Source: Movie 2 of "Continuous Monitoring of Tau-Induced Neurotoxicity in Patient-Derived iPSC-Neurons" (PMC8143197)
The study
The authors make cortical neurons from human iPSCs by NGN2 induction, from a cognitively normal donor (control) and a familial Alzheimer's donor (PSEN1 L435F). The neurons carry a fluorescent tau reporter. Brain lysate from rTg4510 mice (human P301L tau), a source of misfolded tau "seeds", is added to the medium and single neurons are tracked.

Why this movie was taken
It shows individually tracked neurons of the control line. "Control" in the label means the donor line; all wells received 10 µg seed lysate, within 2 h before imaging. Cyan: TauRD(P301L)-YFP, a tau repeat-domain reporter designed to clump only if seeded. Red: NucSpot 650, a nuclear dye, faint in living nuclei and bright after cell lysis; DNase was added to clear nuclei already dead. Layout: 10 × 10 tiles, each centred on one selected (not random) neuron; neighbours may intrude. Four differentiations pooled. Epifluorescence, 10× objective, every 2 h for 7 days; clock in hours. No scale bar.

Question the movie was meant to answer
How do the reporter's distribution and the nuclear dye signal behave over time in each neuron, and are the two related?

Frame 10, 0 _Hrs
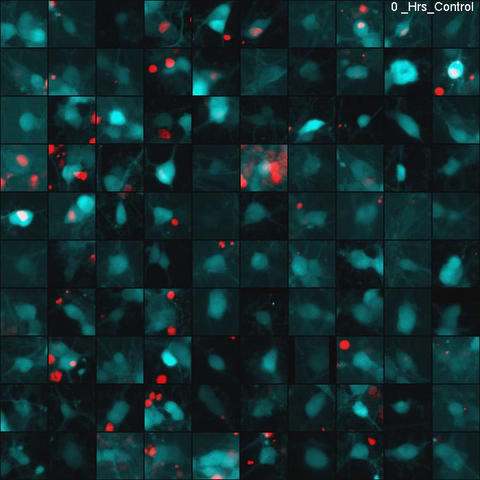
These human cortical neurons each carry a pool of tau repeat domain fused to YFP. The repeat domain is the part of tau that binds microtubules and also forms the core of tau filaments. P301L makes it more prone to misfold, but it normally stays soluble until a seed templates it. Work in other cells and neurons finds that seed entry into the cytosol limits the rate of seeding, by routes that differ between cell types (PMC9108550), so a lag is expected. The second readout is death: when the membrane fails, NucSpot floods in and binds DNA, and soluble reporter should leak out. Tracking both in the same neuron tests whether clumping precedes, accompanies or is independent of lysis.

At the start, nearly all the tracked neurons hold their reporter in the soluble state. It fills the somata smoothly and extends into thin neurites in several cells, with no convincing inclusions. Expression varies widely between neurons, so the supply of convertible tau probably does too. Most strongly NucSpot-positive bodies are compact and lie beside reporter-filled somata, probably dead neighbours or debris that escaped DNase. In a few neurons NucSpot overlaps a bright, intact-looking soma; this could be early permeability, strong living-nucleus staining or a dead cell lying above or below, which widefield imaging cannot separate.

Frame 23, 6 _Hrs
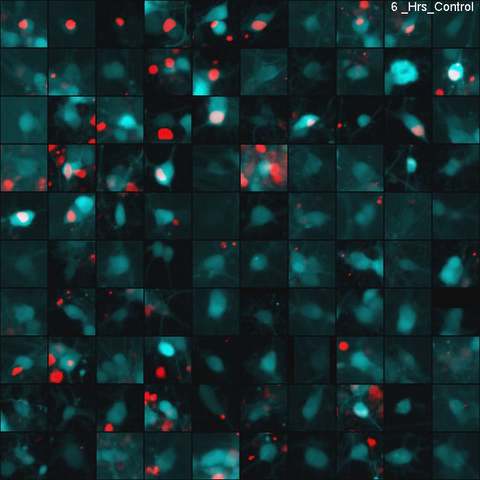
Some neurons are now losing membrane integrity, and they do so before any visible tau clumping. NucSpot changes little until 2 h, then rises by 4 h and further by 6 h. In several top-row neurons a compact, bright nucleus replaces the soma's diffuse reporter, as expected if soluble tau-YFP leaks out at lysis. Other neurons gain strong nuclear NucSpot yet keep a bright soma, so their membranes may be only partly permeable, or the reporter has not yet escaped. One that already showed overlap at 0 h now has a brighter nucleus and dimmer reporter, favouring early permeability there. Continued dye loading could add to the rise.

Most neurons still hold smooth reporter. One living-looking soma has gained a small bright point, visible from 4 h and still there at 6 h: a candidate first inclusion, but unproven. These early deaths therefore need no visible inclusion; lysate toxicity or handling stress are possible causes, and no unseeded wells are shown.

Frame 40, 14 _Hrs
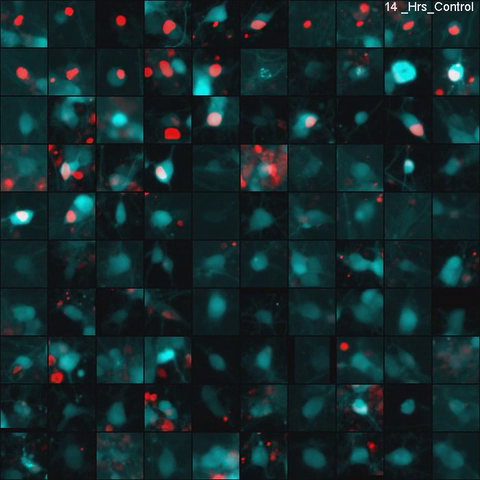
Soluble tau reporter is now converting into inclusions. In one second-row neuron, small points appear in the smooth somatic pool by 8 h and become a cluster of bright puncta by 14 h, while the diffuse signal nearly vanishes and NucSpot stays low. Local brightening as the diffuse pool empties fits recruitment of soluble tau onto several seeded sites; leakage alone would only dim it. A tenth-row soma also draws its reporter into a bright streak between 12 and 14 h. A second-row neighbour two tiles along shows a less certain bright core, and the earlier candidate point persists without obvious growth.

Lysis continues separately: at least five more neurons acquire compact, NucSpot-bright nuclei, two by 10 h and three between 12 and 14 h, without clear prior puncta. Visible inclusions are therefore neither required for death nor immediately lethal so far. Tiles seem ordered by death time, so this sequence is not spatial spread.

Several somata whose nuclei filled with NucSpot within the first 8 h keep their shape and reporter, and the stain has levelled off. A dead cell lying over them is unlikely where the stain appeared inside the soma's own outline. Nuclear dye alone therefore need not mean lysis: an intact cell's nucleus may stain strongly, or its membrane may pass the small dye but hold back the reporter protein.

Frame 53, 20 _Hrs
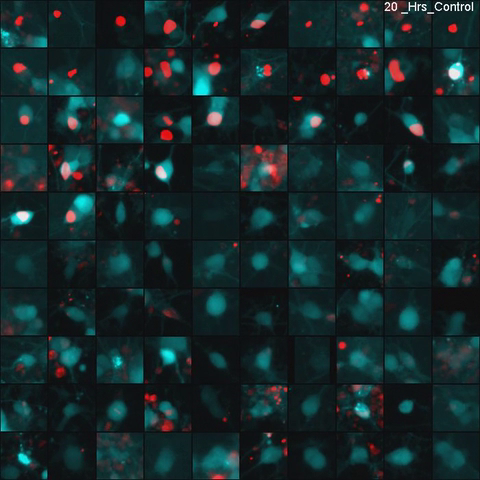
The first neuron with clear inclusions has now lysed. Its puncta were established at 14 h, NucSpot floods its nucleus by 18 h, and the clustered tau reporter remains beside the dead nucleus at 20 h, as expected if the aggregates are insoluble. Its neighbour with the uncertain bright core follows the same order. These two cells make a link between clumping and death plausible, with a lag of hours, but cannot establish cause.

Soluble-state neurons die too: a dim one lysed by 16 h, and two third-row neurons become NucSpot-bright by 20 h. In a very bright second-row soma NucSpot forms a crescent by 16 h, yet the reporter is lost only between 18 and 20 h, so nuclear staining can precede leakage by hours. One earlier dead nucleus leaves its tile as the view shifts, which is not recovery.

Conversion starts in more neurons: one in the eighth row builds puncta from 16 h into a bright cluster by 20 h while its NucSpot stays low, the tenth-row streak packs into a solid body by 18-20 h, and a first-row neighbour turns punctate by 18 h. A soma with a bright point at 14 h now looks smooth, which weakens that early candidate inclusion. One ninth-row soma rounds up at 20 h with a thin central NucSpot bar, most likely a metaphase plate, so at least one tracked cell is probably a dividing progenitor.

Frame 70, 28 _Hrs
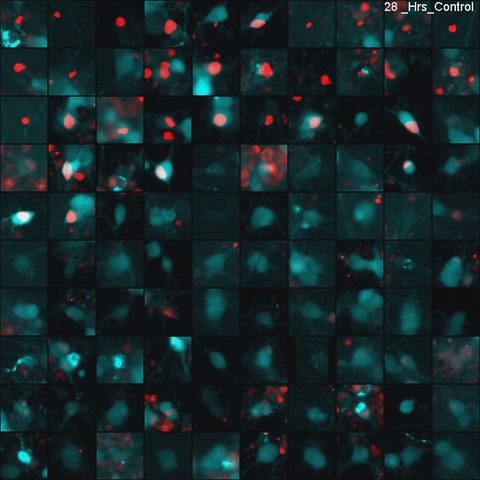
Tau conversion is now appearing in more neurons. One fourth-row cell and one sixth-row neuron gather reporter from about 24 h into arcs or rings of puncta, perhaps around the nucleus, while an eighth-row soma builds a bright body beside a dark centre. Another eighth-row soma gives way to bright threads by 28 h, suggesting inclusions along neurites. NucSpot shows no flood in these cells. The eighth-row cluster first seen at 16 h and the tenth-row body formed by 18-20 h persist without a NucSpot flood, so survival with inclusions varies and can reach 12 h or more.

Lysis continues without visible inclusions: third-row neurons die by 24 h and 26 h, and a very bright second-row soma swells from about 22 h, then loses its reporter by 28 h, exposing a nucleus already stained since the start. Where an inclusion-bearing second-row neuron had died, NucSpot largely clears but puncta persist, supporting insolubility.

The ninth-row cell with the central bar is two cells by 22 h, and round, smooth cells in the fifth, sixth, seventh and tenth rows become paired bodies between 22 and 28 h. Rounding followed by two similar halves fits division, so some tracked cells are residual progenitors rather than postmitotic neurons.

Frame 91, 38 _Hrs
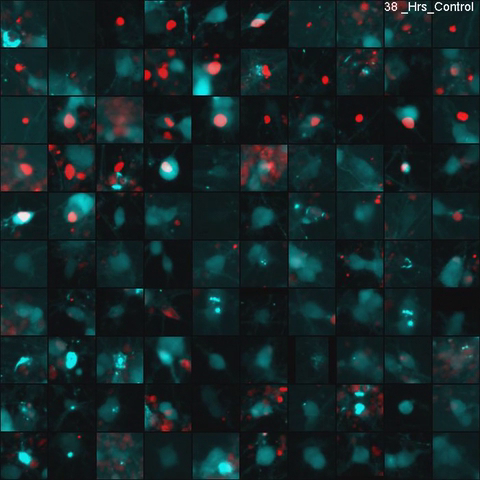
Tau conversion is now accelerating, and in single cells it is fast. In the seventh row, the two halves of the cell that split at 22 h stay smooth through 32 h, both show faint points at 34 h, and by 36 h have lost most of their diffuse reporter to a few intense bodies. That suggests slow seed entry or nucleation followed by rapid recruitment; sisters converting together could have shared seeds at division, which is a guess. Two tiles show matching puncta, so this is probably one event counted twice. In the sixth- and ninth-row pairs only one half turns punctate, by 38 h. A fifth-row soma becomes a ring of puncta from 36 h, and a tenth-row cell condenses its reporter into one bright spot.

In the fourth row, NucSpot flares at 38 h just beyond the end of the arcs seen since 24 h, so the dead cell may be their host or a smooth neighbour. The sixth-row arc and eighth-row inclusions survive, so the lag remains variable.

Smooth third-row neurons also lyse, by 32 h and 38 h. A fourth-row neuron whose nucleus has been NucSpot-bright since 4-8 h loses its reporter only between 36 and 38 h, with no further rise in the stain, so dye entry came about 30 h before leakage. Two other such somata round up, possibly swelling before lysis.

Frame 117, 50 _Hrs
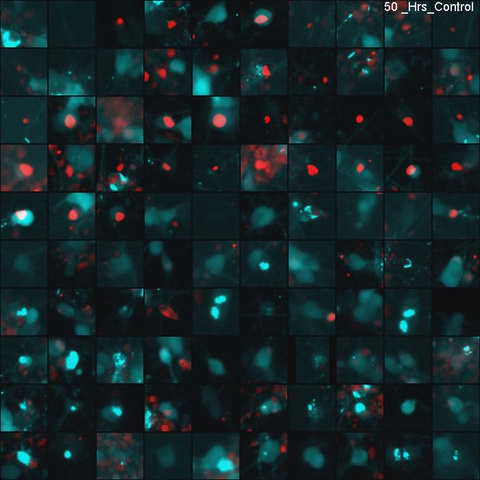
Tau inclusions are growing and consolidating without killing their hosts. In the sixth row, a few points become a cluster by 42 h and one compact body by 50 h, while the other half of that split pair stays smooth; the seventh-row bodies (the duplicated event) enlarge. Continued recruitment and merging, perhaps active gathering, would explain both. Both halves of the tenth-row pair that split at 28 h convert by 44 h, about 16 h later. Other conversions appear in the tenth row at 44-46 h and 50 h, and in seventh- and ninth-row neurons by 48 h, where puncta replace smooth reporter. NucSpot stays low in these cells, and the sixth-row arc has now lasted about 26 h, so visible inclusions can be tolerated for a day or more.

Lysis mostly strikes neurons with smooth reporter: several fourth-row cells die between 40 and 46 h, and a fifth-row cell by 50 h. A rounded fourth-row soma empties by 40 h and a third-row one by 46 h, supporting swelling before rupture; a fifth-row soma is now rounding similarly. In both emptied cells the nucleus had been NucSpot-bright since 4-8 h. This weakens any simple link between clumping and death, although 10× could miss small aggregates.

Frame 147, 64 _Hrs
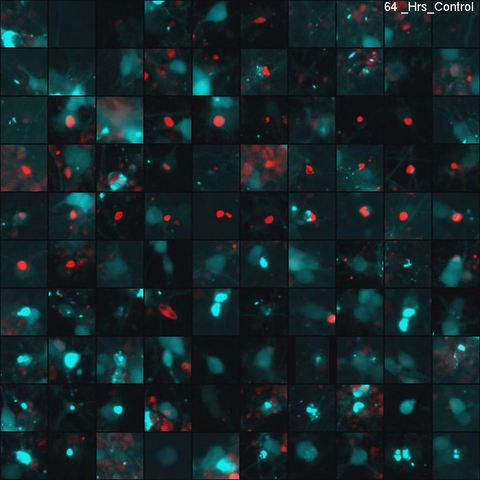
Both paths to death are running, but smooth-reporter neurons still account for most lysis. One fifth-row neuron with puncta since about 36 h lyses by 58 h, roughly 22 h later, and its inclusions stay beside the NucSpot-bright nucleus. At least five other fifth-row cells gain bright nuclei between 54 and 58 h without clear puncta, followed by two in the sixth row by 62 h. Lysis is often abrupt: one soma still holds diffuse reporter as NucSpot floods in at 56 h, then empties by 58 h, as expected for leakage. In another, one half of the fifth-row pair, the nucleus first stains as crescents at 54 h and the reporter is gone only by 60 h; this is probably condensed or fragmenting chromatin, hinting at apoptosis. Its partner stays smooth and NucSpot-low.

The rounded fifth-row soma empties by 54 h, again fitting swelling before rupture. A first-row cell with long-standing overlap rounds from about 40 h and loses its reporter by 52 h with no rise in NucSpot, so that stain probably lay in its own nucleus.

Meanwhile inclusions enlarge: the seventh-row bodies now touch, and tenth-row puncta form clusters. The sixth-row arc survives at about 40 h, so clumping alone does not set time of death.

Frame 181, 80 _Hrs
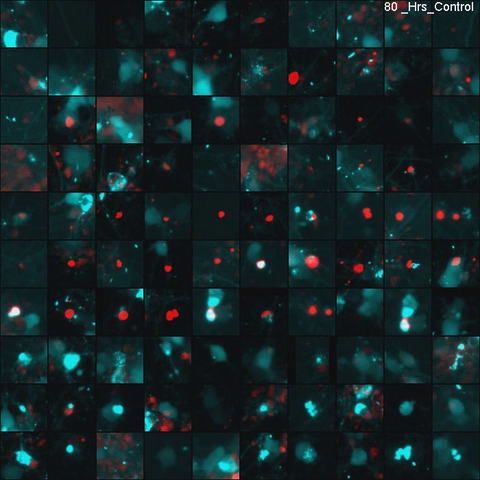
Inclusion-bearing neurons that had survived for a day or more are now lysing, so visible tau aggregates do not protect indefinitely. In the sixth row, NucSpot floods the cell with the compact inclusion by 72 h, about 34 h after its first puncta, while its smooth partner beside it stays NucSpot-low. The arc-bearing neuron follows by 76 h, roughly 52 h after its arc appeared. In the seventh row, a punctate cell lyses by 76 h, and by 80 h NucSpot overlaps a bright body in the first tile and one of the paired bodies in the duplicated event; the other stays negative, as expected if the pair are two sister cells. In the ninth row NucSpot instead builds gradually beside a compact inclusion from about 66 h. Inclusions remain bright through lysis, whereas smooth sixth-row somata empty as their nuclei stain between 66 and 74 h.

Smooth-reporter death therefore continues, and long, variable lags fit slow toxicity or independent death equally well. Survivors keep aggregating: a fifth-row neighbour shows points from about 66 h and a bright ring by 76 h, and tenth-row clusters coalesce, suggesting continued recruitment and merging.

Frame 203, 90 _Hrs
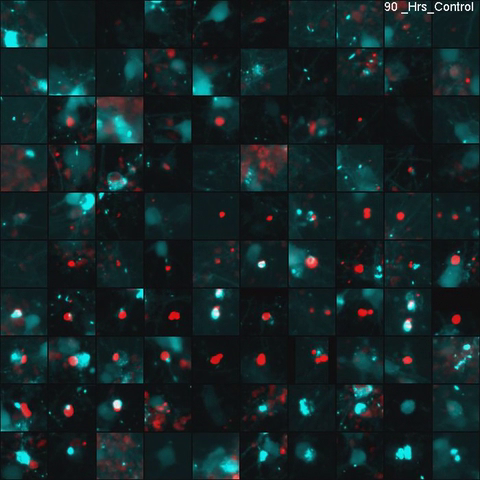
Lysis now takes inclusion-bearing and smooth neurons in similar numbers. In the eighth row, cells with bright tau clusters or scattered puncta gain NucSpot-bright nuclei mostly between 84 and 86 h, and another by 90 h. Some of these inclusions formed between 16 and 28 h, giving lags of about 60 to 70 h. One eighth-row soma shows the two tau states parting: a bright inclusion at its neurite base stays while the remaining diffuse reporter disappears by 88 h as NucSpot fills its nucleus, fitting leakage of soluble tau around an insoluble aggregate. Three ninth-row cells with compact inclusions also reach bright NucSpot, one gradually and one abruptly between 88 and 90 h; the smooth soma beside the latter, apparently its sister, keeps its reporter and low NucSpot. In the duplicated seventh-row event, the second body stains by 84 h, so the sisters die within about 4 h of each other.

Smooth neurons still empty within hours: two in the seventh row by 82 and 84 h, three in the eighth between 86 and 90 h. Lysis therefore needs no visible clumping, and shared late stress could explain both groups. Several ninth- and tenth-row neurons keep large inclusions with low NucSpot, so death remains uncoupled from inclusion size or age.

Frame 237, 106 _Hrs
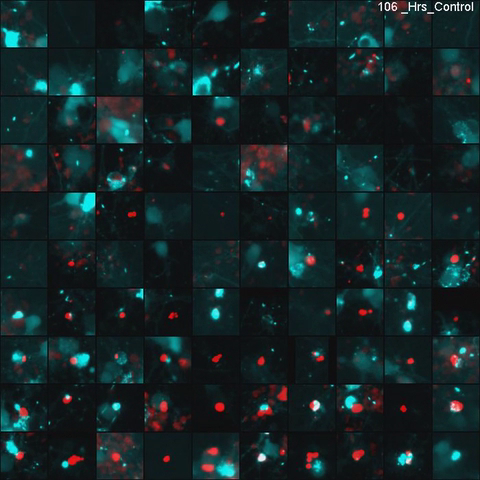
Lysis now reaches most of the remaining tracked neurons. Inclusion-bearing cells die throughout: ninth-row clusters gain NucSpot-bright nuclei by 98 h, and several tenth-row cells follow, two of them at 104 h and one at 106 h. The tenth-row neuron that clumped by 14-16 h reaches peak NucSpot near 100 h, about 84 h later, but its stain built up slowly, so its time of lysis is uncertain. Smooth neurons die too: one round ninth-row soma loses its reporter between 94 and 98 h as its nucleus stains, and two tenth-row somata also empty.

One ninth-row neuron runs the whole sequence quickly: its reporter is diffuse at 90 h, shows puncta by 92-94 h and a ring of them by 98 h, and NucSpot floods in by 100 h. The lag from clumping to lysis thus ranges from hours to days, so conversion may sometimes be part of a terminal decline. One tenth-row cell instead survives as its two-lobed inclusion compacts.

Neighbours are still converting: a bright second-row soma hollows into a ring from about 98 h, and a large smooth sixth-row soma turns punctate between 100 and 106 h, so soluble tau remains seedable late. In sixth-, seventh- and ninth-row dead cells NucSpot fades but inclusions persist, fitting DNase digestion of DNA around insoluble tau rather than recovery.

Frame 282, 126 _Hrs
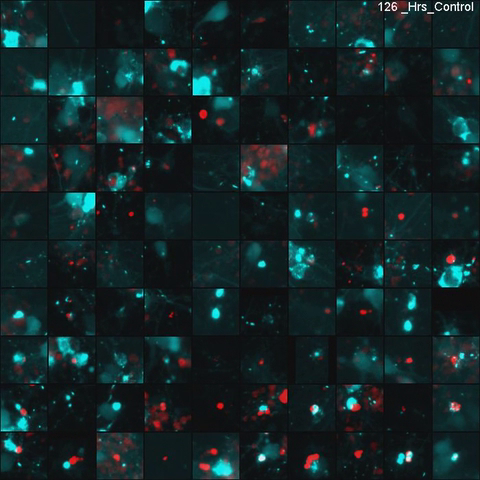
Tracked neurons are nearly finished dying, and most new tau conversion is now in neighbours. In the tenth row, NucSpot overlaps the compact inclusion of the last tile's neuron by 108 h. In the adjacent pair only one of the two inclusion bodies has stained, from 106 h; its sister stays NucSpot-low through 126 h with an equally large inclusion. Deaths have now run through the tiles in order, so the gallery was probably chosen for death and cannot give a survival rate.

A smooth third-row neighbour turns punctate between 112 and 120 h, and a second-row one by 122-126 h. Another second-row cell concentrates reporter into a bright arc by 116 h, while the large punctate sixth-row soma consolidates into dense bodies. Late seed entry, slow nucleation or seeds released by dying cells could each explain this; smooth somata persisting in the first and fifth rows show that conversion is not yet universal.

In the fifth, seventh and eighth rows, dead nuclei shrink or vanish, while the paired seventh-row inclusions barely change, further supporting insoluble tau outlasting DNA. A new NucSpot-bright body appears in a third-row tile at 126 h where no reporter soma was visible, perhaps a non-expressing neighbour dying or a dead cell arriving.

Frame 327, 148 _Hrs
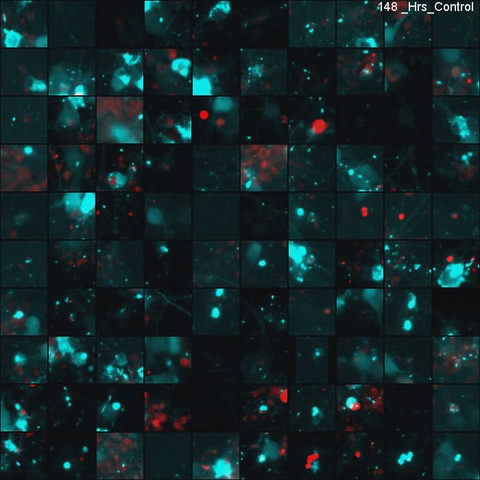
Inclusions are now outliving the dead cells' DNA, while tau conversion continues in surviving neighbours. In the tenth row, NucSpot fades from the stained half of the pair and from several other inclusions between 126 and 148 h, yet the tau reporter stays bright and compact; the other half of the pair never stained. Ninth-row dead cells show the same fading, and several bare nuclei there and in the seventh and tenth rows vanish. DNase digestion around insoluble aggregates explains this best; the dye loss is not recovery.

The long-smooth first-row soma shows its first points at about 138 h and is a bright, irregular cluster by 148 h, so it was late rather than refractory. A dim sixth-row soma, smooth but for one point at 126 h, also loses its diffuse reporter to a cluster, with NucSpot low. Second-row neighbours and one in the sixth row concentrate reporter into denser masses. A fifth-row soma is still smooth, so conversion remains incomplete.

New lysis is sparse: a NucSpot body in the third row suddenly enlarges into a large, rounded one at 144 h, possibly a swollen nucleus or a dead cell drifting in.

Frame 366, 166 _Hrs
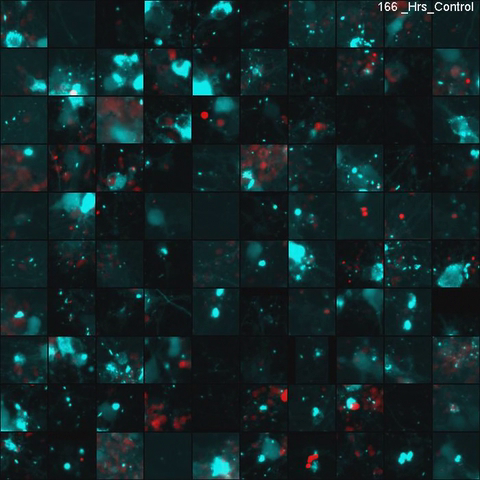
By day seven the tracked neurons are a record of finished deaths: tau inclusions persist while DNA is cleared, and conversion continues among neighbours. The paired seventh-row and tenth-row inclusions barely change. The large third-row NucSpot body stays in place but shrinks and dims, mostly after 154 h, favouring a swollen dead nucleus being digested over a drifting cell. A compact sixth-row nucleus beside the large reporter-filled cell also nearly disappears.

A first-row neighbour holds a bright, nearly continuous reporter mass until about 162 h, then breaks into discrete bodies by 166 h with NucSpot low, suggesting late conversion or fragmentation of the cell. The large sixth-row soma's dense mass also loosens, its brightest area falling about fourfold after 148 h without NucSpot entering; the aggregates may be dispersing or the cell may have moved in depth. Puncta in a large fourth-row soma brighten and multiply, fitting continued recruitment, while the fifth-row soma remains smooth, as do the unconverted partners in the sixth- and ninth-row pairs.

Across the movie, clumping and lysis overlap without a fixed order: many neurons died smooth, others hours to days after clumping. The selected cells, without unseeded wells, cannot show whether aggregates caused death.

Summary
Each neuron holds a soluble pool of tau repeat-domain reporter that can be templated into inclusions if seeds reach the cytosol; that entry step is known from other work (PMC9108550), not seen here. At 0 h the reporter is almost entirely smooth. The first clear conversion begins by 8 h, others by 14-20 h, and more follow from 24 h. In single cells, hours to days of smooth reporter give way over about 2 to 10 h to bright puncta as the diffuse pool empties, fitting slow entry or nucleation followed by faster recruitment. Puncta then enlarge and often consolidate into compact bodies.

NucSpot-bright nuclei appear from 4-6 h, and deaths run through the tiles in order until 108 h. In most smooth neurons reporter loss comes within hours of NucSpot entry, whereas inclusions stay beside the dead nucleus. In several, however, the nucleus is stained from the start or by 8 h and the reporter leaves only 20-50 h later, after the soma swells. Through 64 h most dying neurons look smooth; from about 72 h inclusion-bearing cells join them in similar numbers. By 166 h many dead nuclei have been cleared, inclusions remain, and neighbours are still converting.

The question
Partly answered. The reporter's behaviour is clear: smooth at 0 h, clumped in some neurons by 20 h and in many by 64 h, and persistent to 166 h. NucSpot usually rises abruptly, sometimes gradually, then often fades as DNA is cleared; alone it does not time lysis, because some stained cells keep their reporter for a day or more. The relation is not settled. Many neurons lyse without visible inclusions (20, 64 h); others clump first, then lyse hours to about 70 h later (84-106 h). Late-dying cells also had more time to clump, so the increasing overlap need not be causal. The companion mutant-line gallery is captioned as the first 100 deaths, and the death order here suggests the same selection. That, one duplicated event, no unseeded wells and 10× resolution prevent a test of risk.

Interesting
1. Inclusions outlast their hosts: the seventh-row bodies stay compact to 166 h, long after NucSpot fades. Persistence is certain; that these remnants seed the late-converting neighbours is a guess. Test by transferring debris, with or without tau immunodepletion, to fresh reporter neurons after removing the original lysate.

2. Some tracked cells divide: one shows a NucSpot bar like a metaphase plate at 20 h and two cells at 22 h, and four others round up and split by 28 h. In four of these five pairs, inclusions follow 12-16 h later, in both sisters or only one. In the two pairs where one sister converted, that sister died and the smooth one was intact at 166 h; but in another pair a smooth sister died, and in another one converted sister never stained. Division is likely; that it shares out seeds or aids conversion is a guess, and these pairs are few and selected. Test by following unselected sisters with a mitotic inhibitor and labelled seeds.

3. Several somata with long-stained nuclei swell before emptying, while one nucleus stains as crescents at 54 h and another dying soma empties within 2 h. Selective permeability or more than one death route may operate; I have low to moderate confidence. Test with a second impermeant dye, caspase reporters, annexin V, and apoptosis or necroptosis inhibitors, in seeded and unseeded wells at finer time resolution.

